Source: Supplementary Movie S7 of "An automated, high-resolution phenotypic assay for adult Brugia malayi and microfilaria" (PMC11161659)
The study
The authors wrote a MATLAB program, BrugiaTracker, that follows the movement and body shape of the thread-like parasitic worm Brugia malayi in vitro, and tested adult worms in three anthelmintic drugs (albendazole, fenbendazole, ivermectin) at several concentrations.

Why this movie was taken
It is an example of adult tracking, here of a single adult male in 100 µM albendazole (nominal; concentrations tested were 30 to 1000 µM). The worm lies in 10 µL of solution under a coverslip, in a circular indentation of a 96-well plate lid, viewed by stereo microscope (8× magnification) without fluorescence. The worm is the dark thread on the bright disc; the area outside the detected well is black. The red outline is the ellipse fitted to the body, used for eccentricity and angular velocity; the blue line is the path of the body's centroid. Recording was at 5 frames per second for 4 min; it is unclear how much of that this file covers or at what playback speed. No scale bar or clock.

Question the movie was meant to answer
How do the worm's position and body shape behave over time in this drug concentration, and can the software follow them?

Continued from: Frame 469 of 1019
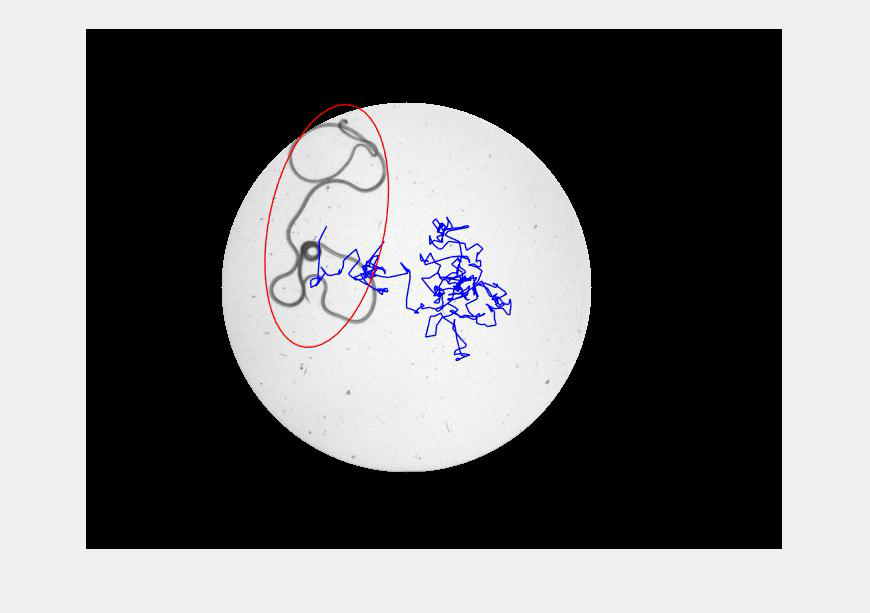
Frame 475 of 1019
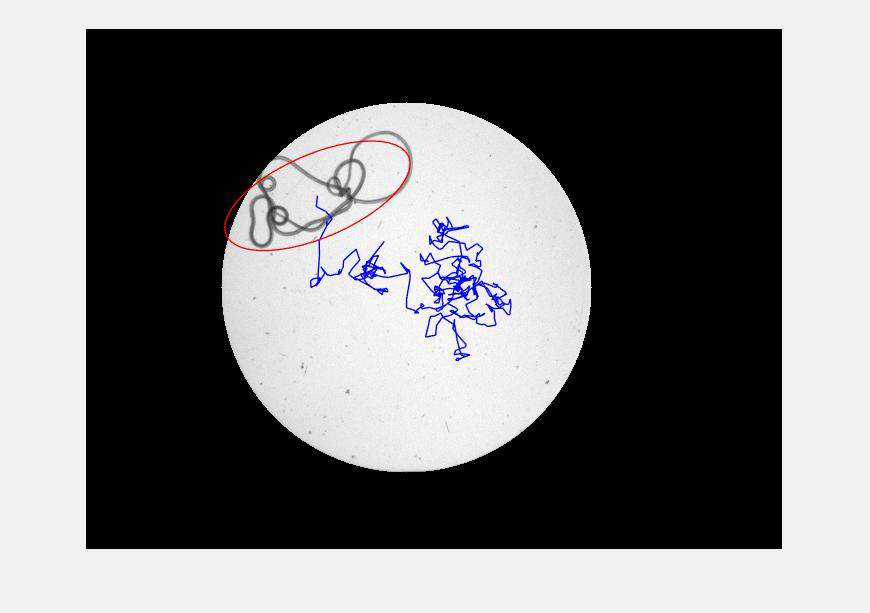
The worm keeps moving without a visible pause: it swings its tapered, probably anterior end across the gap toward the rear loops and folds it in among them, in just over a second if all frames were kept. The front first sweeps inward, then lies over the rear loops with its tip trailing, and finally becomes hard to tell from overlapping strands. Meanwhile the mid-body loops move to the well's edge and the broad rear loop moves away from it, so the body really does turn here, and the centroid travels on along the margin by about a sixth of the well's radius.

The single dense ring slides apart into two. It was therefore probably two stacked turns of a helix, like the pair that slid together earlier, though a new turn could have formed. Paired turns that join and part without opening favour stored twist, perhaps with held contraction.

The probable tail bends into a zigzag, then recoils into a dense knot at a body crossing, consistent with ventral muscle tone returning. Rapid, regionally independent bending persists without visible paralysis.

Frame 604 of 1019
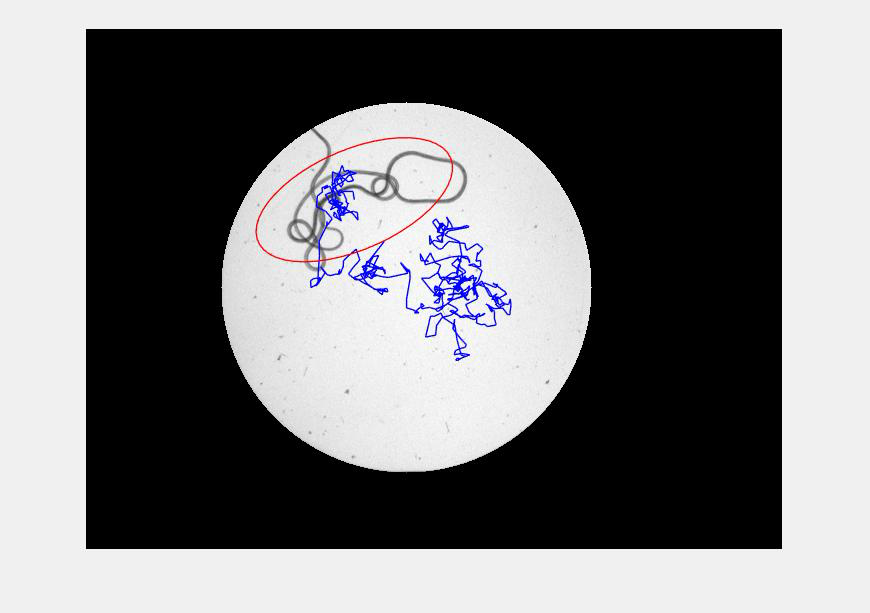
The worm stops relocating and settles into its new site, coiling and extending there for about 26 seconds if all frames were kept. The centroid winds a small second tangle near the well's edge, so this worm now alternates between dwelling and moving on. Motor drive need not have changed: bends that largely cancel produce little net travel, and the nearby wall may also confine the worm.

The body packs into a dense bundle, flattens, opens into broad loops, rounds up again and finally extends. Meanwhile the tapered, probably anterior end emerges on the side away from the edge, then along one flank, and then hooks toward the edge, where a strand finally passes under the mask.

Midway, a ring caps a closely paired strand, as twist stored in a looped rod would produce, though held contraction could contribute. The probable tail is densely beaded early, but later overlaps hide whether it uncurls. Posture remains variable, with no visible paralysis past the midpoint of the movie.

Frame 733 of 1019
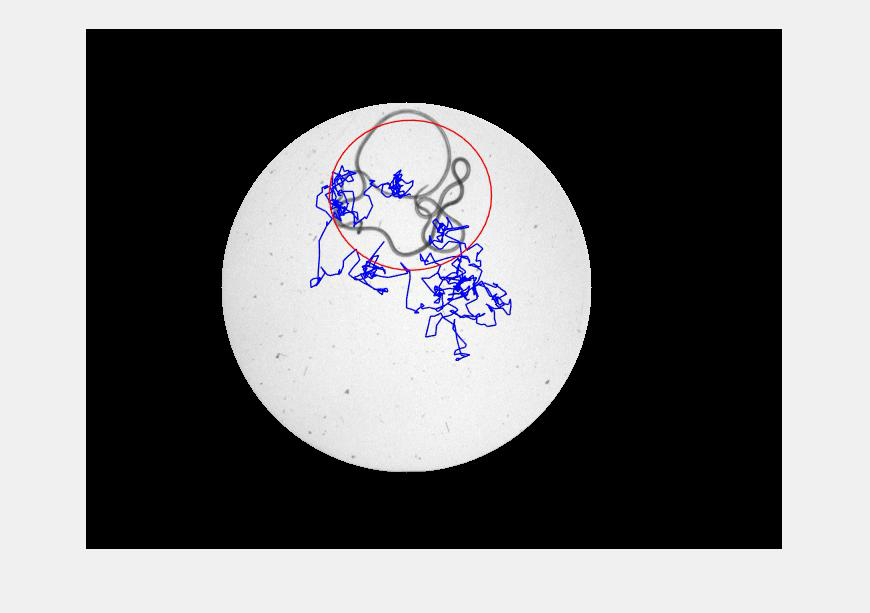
The worm leaves the site where it had settled, shifts along the well's margin, and then dwells again, so that settling was only a pause. The move is brief, taking about the first six seconds of this 26-second interval (if all frames were kept). The centroid then winds a third, compact tangle for most of the remaining time while the body stretches, bundles and opens wide, so the small net travel during that dwelling reflects bends that cancel rather than weak muscle.

During the dwelling, the tapered, probably anterior end reaches back past the old site twice, hooked at the tip and well outside the ellipse, so head probing and trunk displacement can point in opposite directions. A broad arc repeatedly lies against the well's edge, where the wall probably guides the body.

A side loop crosses itself into a figure of eight, both during the move and again at the end, as a twisted rod would; this strengthens stored twist over held contraction alone. The probable tail shows dark beads during the dwelling, then probably ends as a short hook clear of the main crossing. No paralysis is visible, though a modest slowing could be missed.

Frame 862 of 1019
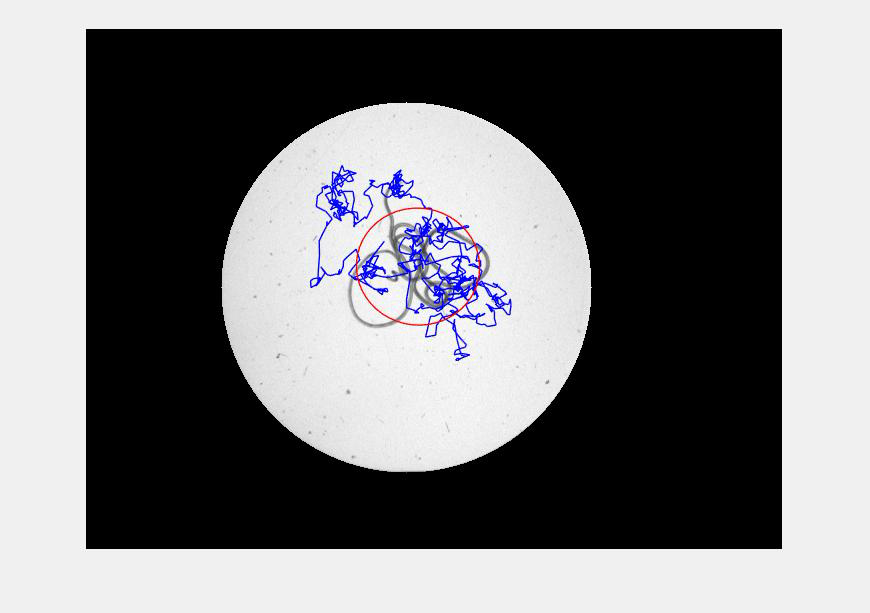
The worm gives up the well's margin and works its way back to the ground it used early on. Its relocation was therefore reversible, and the wall may guide the body but does not hold it. The move takes about 26 seconds if all frames were kept and comes in steps: the body first spreads between the two sites, the centroid then dwells between them while the trunk bundles and reopens, and finally the trunk shifts inward. Such pauses fit large, partly cancelling bends that only sometimes gain traction.

The tapered, probably anterior end leads at first, reaching far out on the inward side with a hooked tip while the probable tail lags toward the old site. It then swings back and probes mostly toward ground the worm had left, even as the trunk shifts inward, so the head does not steer the whole move. The tail keeps a small, tight curl even clear of other strands, again favouring its own ventral muscle tone over gripping.

The worm then packs tightly and throws out one broad loop, while a thin tip, probably the anterior, projects back toward the margin. Bending and displacement both persist, so there is still no visible paralysis.

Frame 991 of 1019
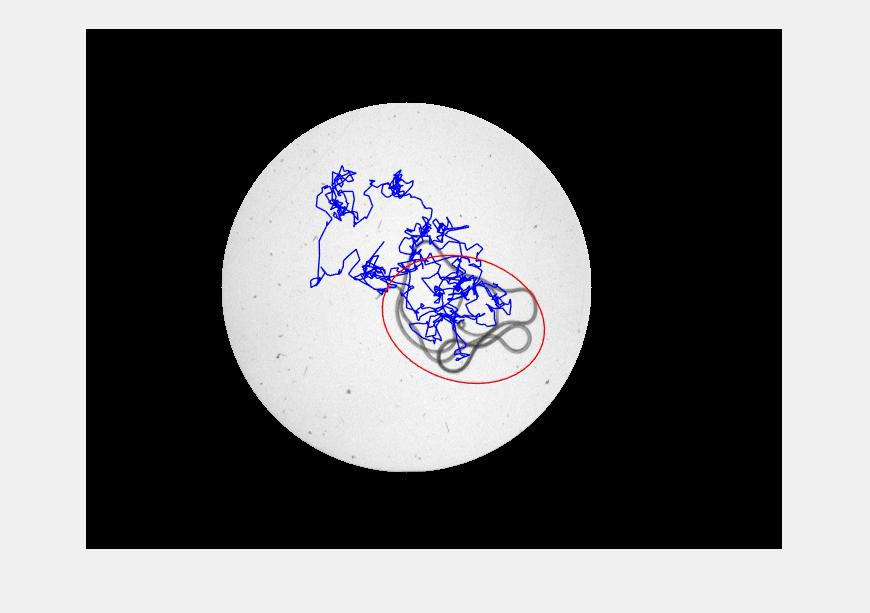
The worm first slips back to the site of its first relocation, on the far side of its early ground, then returns, so its homeward move was less direct than I described. Over about 26 seconds (if all frames were kept), it folds into lengthwise loops at that earlier site, bundles, and stretches into two looped regions reaching away from the margin it left. The trailing loops are then gathered in, and the centroid follows onto old ground. Extending and then gathering probably yields net travel whenever one region grips better than the other.

A thin, hooked end, probably the anterior, projects beyond the ellipse midway. The final posture opens from a compact bundle and carries two small side loops beside crossed strands, again fitting stored twist. The probable tail coil cannot be followed through the overlaps.

Near the end of the movie, there is still no visible paralysis. My earlier phrase "this early" assumed a recent exposure, but time in drug is not given.

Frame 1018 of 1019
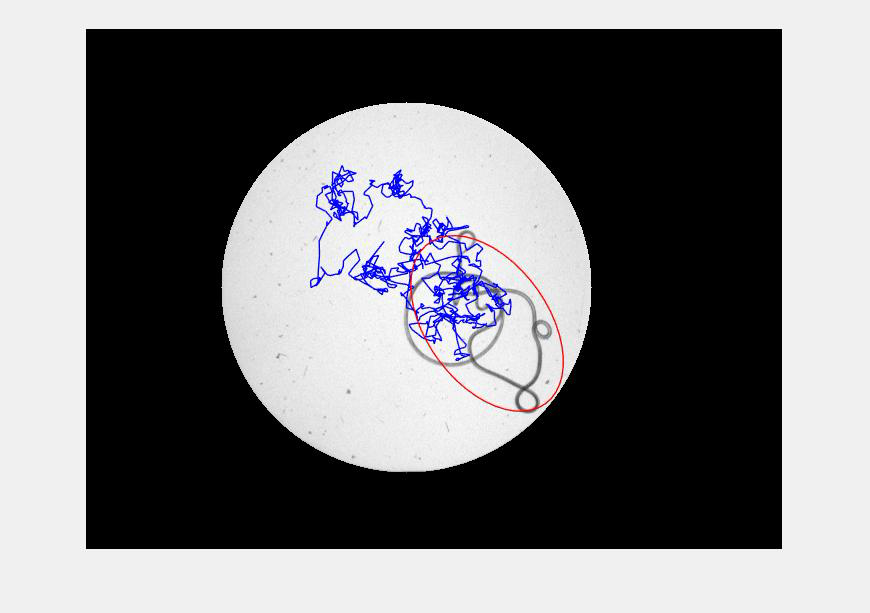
The worm ends the movie still bending strongly, and in about five seconds (if all frames were kept) it shows how one of its small rings is made. It stretches, bundles, then throws a mid-body hairpin toward the well's edge. The hairpin's arms close together and cross, and as they spread apart the end loop tightens into a ring. No separate strand traps it, so stored twist and tension from neighbouring bends probably close it, with local contraction possibly helping. A second ring beside it persists while these arms reshape.

Meanwhile the tapered, probably anterior end reaches the opposite way, hooks back and folds in, so distant regions still act independently. A hook later projects nearby, but its identity is uncertain, and overlaps hide the tail coil.

The centroid stays on old ground despite these large changes. Sustained movement fits albendazole sparing fast neuromuscular signalling, but without an untreated worm or known exposure time, subtle slowing or later harm remains possible.

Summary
The adult male *Brugia malayi* moves by bending a pressurised tube: longitudinal muscles contract on one side while the opposite side relaxes. Times assume all frames were kept at 5 per second, giving about 3.4 minutes. From the start the worm alternated between gathering into knots and opening into loops. By 15 s (frame 76) its tapered, probably anterior end was probing while the rear stayed nearly anchored. Until about 70 s the trunk mostly coiled over the same broad area, because its bends largely cancelled. It then relocated (frame 400, 80 s), with its ringed middle going first, the head swinging round next and the rear following. A fast move of about a third of the well's radius (frames 463 to 469) took it on to a site by the well's margin by 95 s (frame 475). It dwelt there, shifted along the margin in about 6 s and dwelt again until about 147 s. It then returned in steps, with a detour to the first relocation site at about 175 to 179 s, and was back on early ground by about 198 s, still coiling vigorously at the end (frame 1018). Fast, regionally independent bending throughout fits the known action of albendazole on tubulin polymerisation (PMC7994942), which need not block fast neuromuscular signalling. The drug's need for metabolic activation (same source) or short exposure could also explain it, and the movie does not test these.

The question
The movie answers partly. In this worm, position alternated between local dwelling and stepwise relocation, ending on old ground (frames 76, 400, 475, 1018). Body shape changed much faster, between compact and extended within about a second at times, with no visible paralysis. The paper's companion movies give a rough comparison: the centroid travelled about 23 well radii here, 25 in a control worm and 6 in a worm in 10 µM ivermectin, over similar frame counts. This worm's mean centroid speed fell by about a quarter from the first to the last third, against about an eighth in the control; dwelling, the wall and the mask could contribute. The ellipse centre stayed close to the worm throughout, differing from an independently measured body centre by about 0.03 well radii (median) and at most 0.17. However, the ellipse misses head probing (frame 76) and loops (frame 1018), its axis swings when loops rearrange, and the mask may hide parts at the edge (frame 400). One worm per condition, with unknown exposure time, cannot show whether albendazole had a mild effect.

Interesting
1. The tapered end probes while the trunk stays coiled (frame 76). It leads some moves (frames 91, 749), but in the first relocation the middle went out while the head still pointed the other way (frames 333 to 365). This could mean separate anterior motor drive, perhaps for searching, without the head steering the trunk. I am confident of the movement, moderately of head identity and unsure of its function. Marking head and tail at higher magnification, tracking curvature along the body and offering a host or female cue would test it.

2. Small rings persist and travel with the body; two slid together into a stack (frames 379 to 399), a dense ring slid apart into two (frames 469 to 475), and at the end a hairpin tightened into one (frame 1018). Small loops of this kind also form in the control worm, so the drug is not needed to produce them. Stored twist is likely, with held contraction possibly helping; confidence is moderate. Three-dimensional imaging, comparing deeper wells and relaxing the muscle would separate these causes.

3. The probable tail coil loosens and re-forms, even clear of other strands (around frames 103 and 469). A spirally curled tail is a recognised feature of *B. malayi* males (PMC4544663), and the control and ivermectin worms show a coiled end too. It probably reflects adjustable ventral muscle tone, which could serve mating grip. I am fairly confident of the coiling but not its role. Comparing males alone and with females, and applying cholinergic or GABA-acting drugs, would test it.

